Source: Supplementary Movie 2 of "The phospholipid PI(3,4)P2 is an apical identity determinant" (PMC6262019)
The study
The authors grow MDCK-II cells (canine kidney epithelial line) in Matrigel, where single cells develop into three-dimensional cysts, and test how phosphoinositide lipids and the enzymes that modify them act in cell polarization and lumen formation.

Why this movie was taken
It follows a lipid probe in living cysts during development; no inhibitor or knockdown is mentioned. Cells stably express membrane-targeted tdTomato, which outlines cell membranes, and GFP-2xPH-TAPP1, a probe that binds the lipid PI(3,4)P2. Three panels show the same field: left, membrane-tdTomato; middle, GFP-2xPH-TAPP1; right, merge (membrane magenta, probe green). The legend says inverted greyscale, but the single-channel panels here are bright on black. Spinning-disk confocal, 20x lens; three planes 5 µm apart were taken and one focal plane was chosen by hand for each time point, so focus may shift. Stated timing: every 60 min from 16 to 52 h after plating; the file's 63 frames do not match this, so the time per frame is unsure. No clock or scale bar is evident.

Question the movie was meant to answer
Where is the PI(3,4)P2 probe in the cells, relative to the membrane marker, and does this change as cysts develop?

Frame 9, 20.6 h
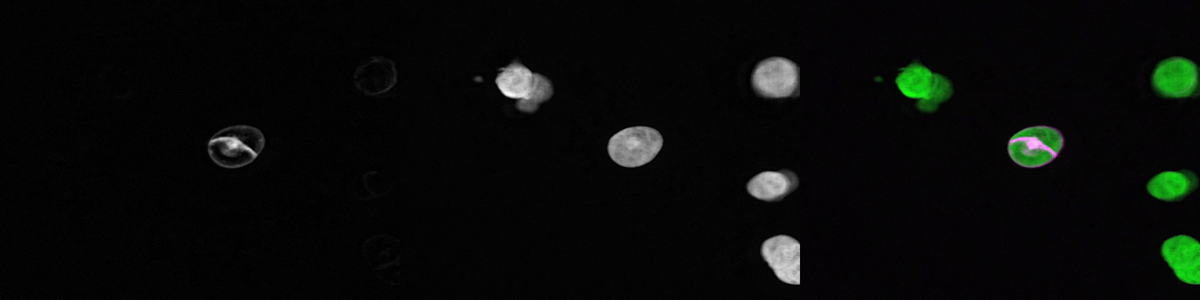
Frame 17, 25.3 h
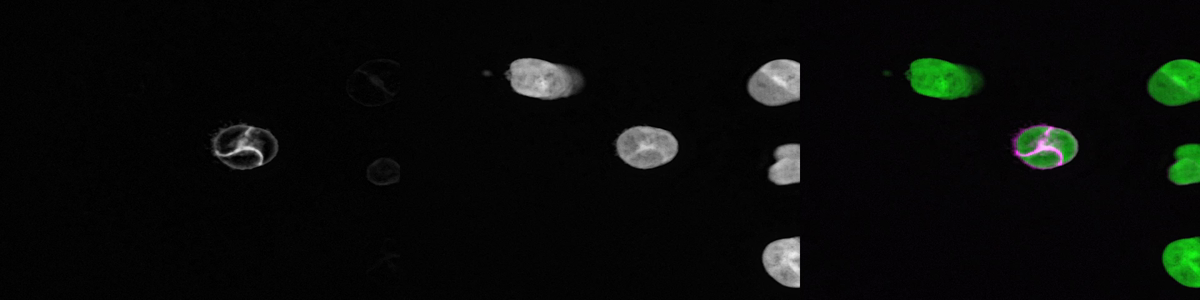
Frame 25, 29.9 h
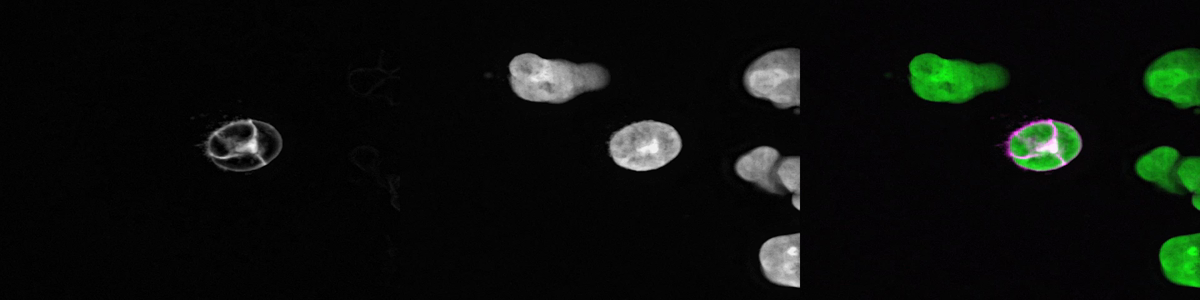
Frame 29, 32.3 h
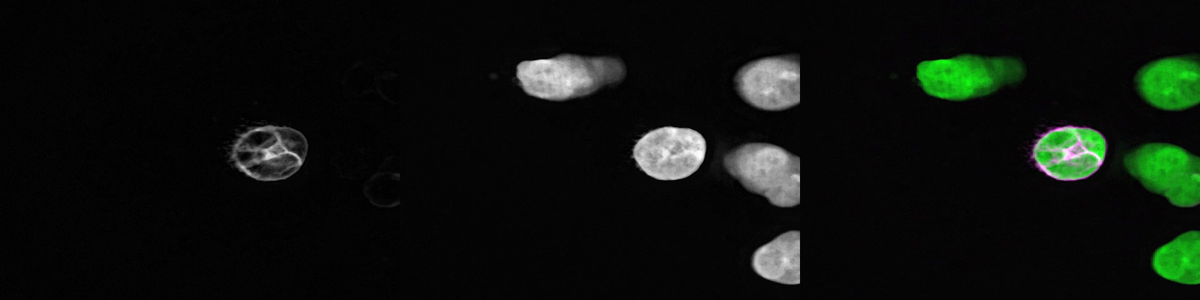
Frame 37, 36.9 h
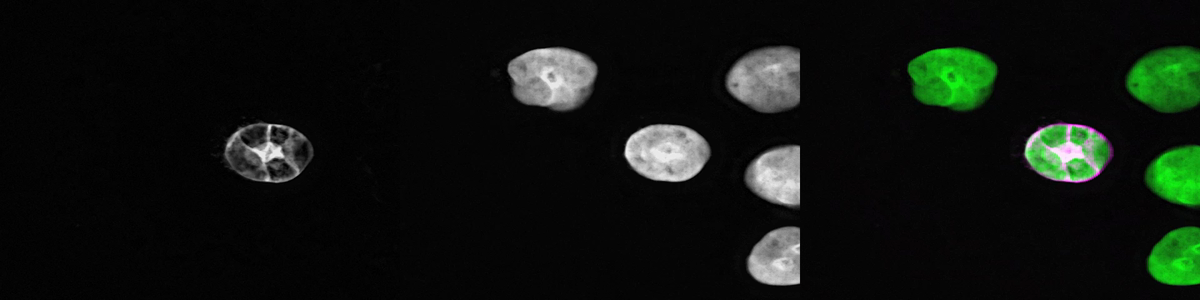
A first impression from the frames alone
PI(3,4)P2 probe marks the hub before the lumen opens, then the mature border becomes membrane-rich but probe-poor. Seen: the probe concentrates at the meeting point from 19.5 h, about 13 h before any possible opening. By the notes' estimates it reaches about 1.6 times cytoplasm at 22.4 h. At 33-38 h the hub carries both signals. By 47-52 h the lumen border, away from the luminal body, is dominated by membrane-tdTomato, with the probe no higher than on lateral contacts. Inference: PI(3,4)P2 could be a transient signal of apical initiation that is diluted, converted or internalized as the lumen expands. Packed apical endosomes could instead explain the early focus, and averaging with the dark lumen could lower the late rim. The shared optics make the changed ratio of probe to membrane harder to dismiss than either signal alone.

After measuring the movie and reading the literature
Lipid probe gathers early, persists but weakens
In one growing kidney-cell cyst a probe for the lipid PI(3,4)P2 gathered where the cells meet before a cavity appeared, and it was still above other cell borders at the cavity wall in all 27 late frames measured, though its lead over them narrowed for reasons this movie cannot settle.

Limits first. A binding-dead probe in live cysts, raw stacks and a second membrane-marked cyst were not available. Late counts are frames of one cyst.

MDCK cysts make a lumen by sending apical vesicles to a patch on the cell contact, which then opens. The first reader proposed that the PI(3,4)P2 probe marks this patch early and then leaves the lumen border.

The early half holds. The probe at the central membrane spot exceeds other membrane ridges in 11 of 11 frames from 7 to 17 (median 1.35 against 1.06 times cytoplasm), and in 34 of 40 frames up to frame 40. In Movie 1 the probe is raised on Rab11a-bright spots at 20 of 23 time points. That this movie's hub is the same Rab11a vesicle cluster is inferred. The paper already describes this and cites both movies; Fig. 1e shows it with Podxl.

The late half is mostly not supported. The border is a thin line between probe-filled cytosol and a dark cavity, so a real rim can look poor: a synthetic excess of 0.2 reads 0.85-0.95 after blur. With one fit applied to both borders, the rim exceeds lateral contacts in 27 of 27 frames from 37 to 63 (median excess 0.243 against 0.047), and per membrane signal in 26 of 27. Planted signals are recovered. The paper's open-lumen images also show a probe rim.

Some measurements go against me. The rim's lead narrows: its slope falls from 0.231 to 0.166 while the lateral slope rises from 0.031 to 0.075, and the gap trends down (rho -0.72). The membrane channel is clipped from frame 33, which would hide part of a fall, not create one. The basal edge yields 0.11-0.14 from the same fit, near the weakest rims. Two GFP-only cysts gave no clear rim in an automated measure, and the paper's apical:cytoplasm boxes for this probe overlap plain GFP. A separate regression drops already by frames 33-40, before the border is mature.

So a changing ratio is seen; loss of the lipid is not. Dilution into a growing apical membrane, brightening of the marker, focus choice and sharpening are all open, and conversion or internalisation is untested.

Verdict: the early hub is confirmed and published; a border no higher than lateral contacts is rejected for this cyst; a modest narrowing remains, unproven beyond it. Unprocessed stacks of several cysts with wild-type and binding-dead probe would decide.

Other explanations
1. Transient initiation signal, largely converted or internalised after opening. For: falling slope and gap. Against: rim above lateral in 27 of 27 frames; probe on the open lumen in Figs 2b, 3a,b,d and 5a. About 5%. 
2. Dilution: apical membrane grows or tdTomato accumulates faster than the lipid. For: falling rim slope and excess, growing lumen. Against: earlier drop by frames 33-40; no calibrated intensities; one cyst. About 15% as the main reason for the changed look. 
3. Early focus is thick cytoplasm, focus or non-specific probe. For: no binding-dead probe was filmed; reviewer 3 doubted the mutant contrast and clone 1 vs mutant was not significant. Against: 11 of 11 frames, recurrence in Movie 1, and fixed Fig. 1e with Podxl. About 5%. 
4. Rim excess made by sharpening or fit leakage. For: unsharp masking doubled planted rims; the basal edge gave 0.11-0.14, close to the lowest rim values (0.14-0.16). Against: zero-rim synthetics gave 0.00-0.04, all 27 rims exceed 0.13, and the lumen step is smaller than the basal step. Affects size more than sign.

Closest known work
PMC6262019 (source; opened): same cells, probe and movie; reports the early focus and the persistent apical pool. Left as new: only a narrowing of the rim's lead over lateral membrane with time, in one cyst. PMC11609601 (opened, passages only): apical vesicle delivery to the contact in MDCK doublets through Cdc42 with Rab11a/Rab8a; same stage, and the word search returned no PI(3,4)P2 passage. Seen only as abstract openings, not read: PMC4822036 (Rab35 vesicle tethering at the first cleavage site), PMC3707080 and PMC6881148 (apical PI(4,5)P2). Searches showed no title or abstract opening reporting a fall of apical PI(3,4)P2 after opening.

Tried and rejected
Raw rim means rejected as a test of enrichment: biased by the dark lumen and by ray selection. Fixed-percentile masks mixed the luminal body with the rim. GFP-threshold rays on GFP-only cysts: many spots were not lumens; inconclusive, and not in favour of my reading. My earlier rim-vs-lateral comparison used two different templates; replaced by one template, same sign. Script failures: checks (last part), 38. Time per frame is uncertain, so frame numbers are used.

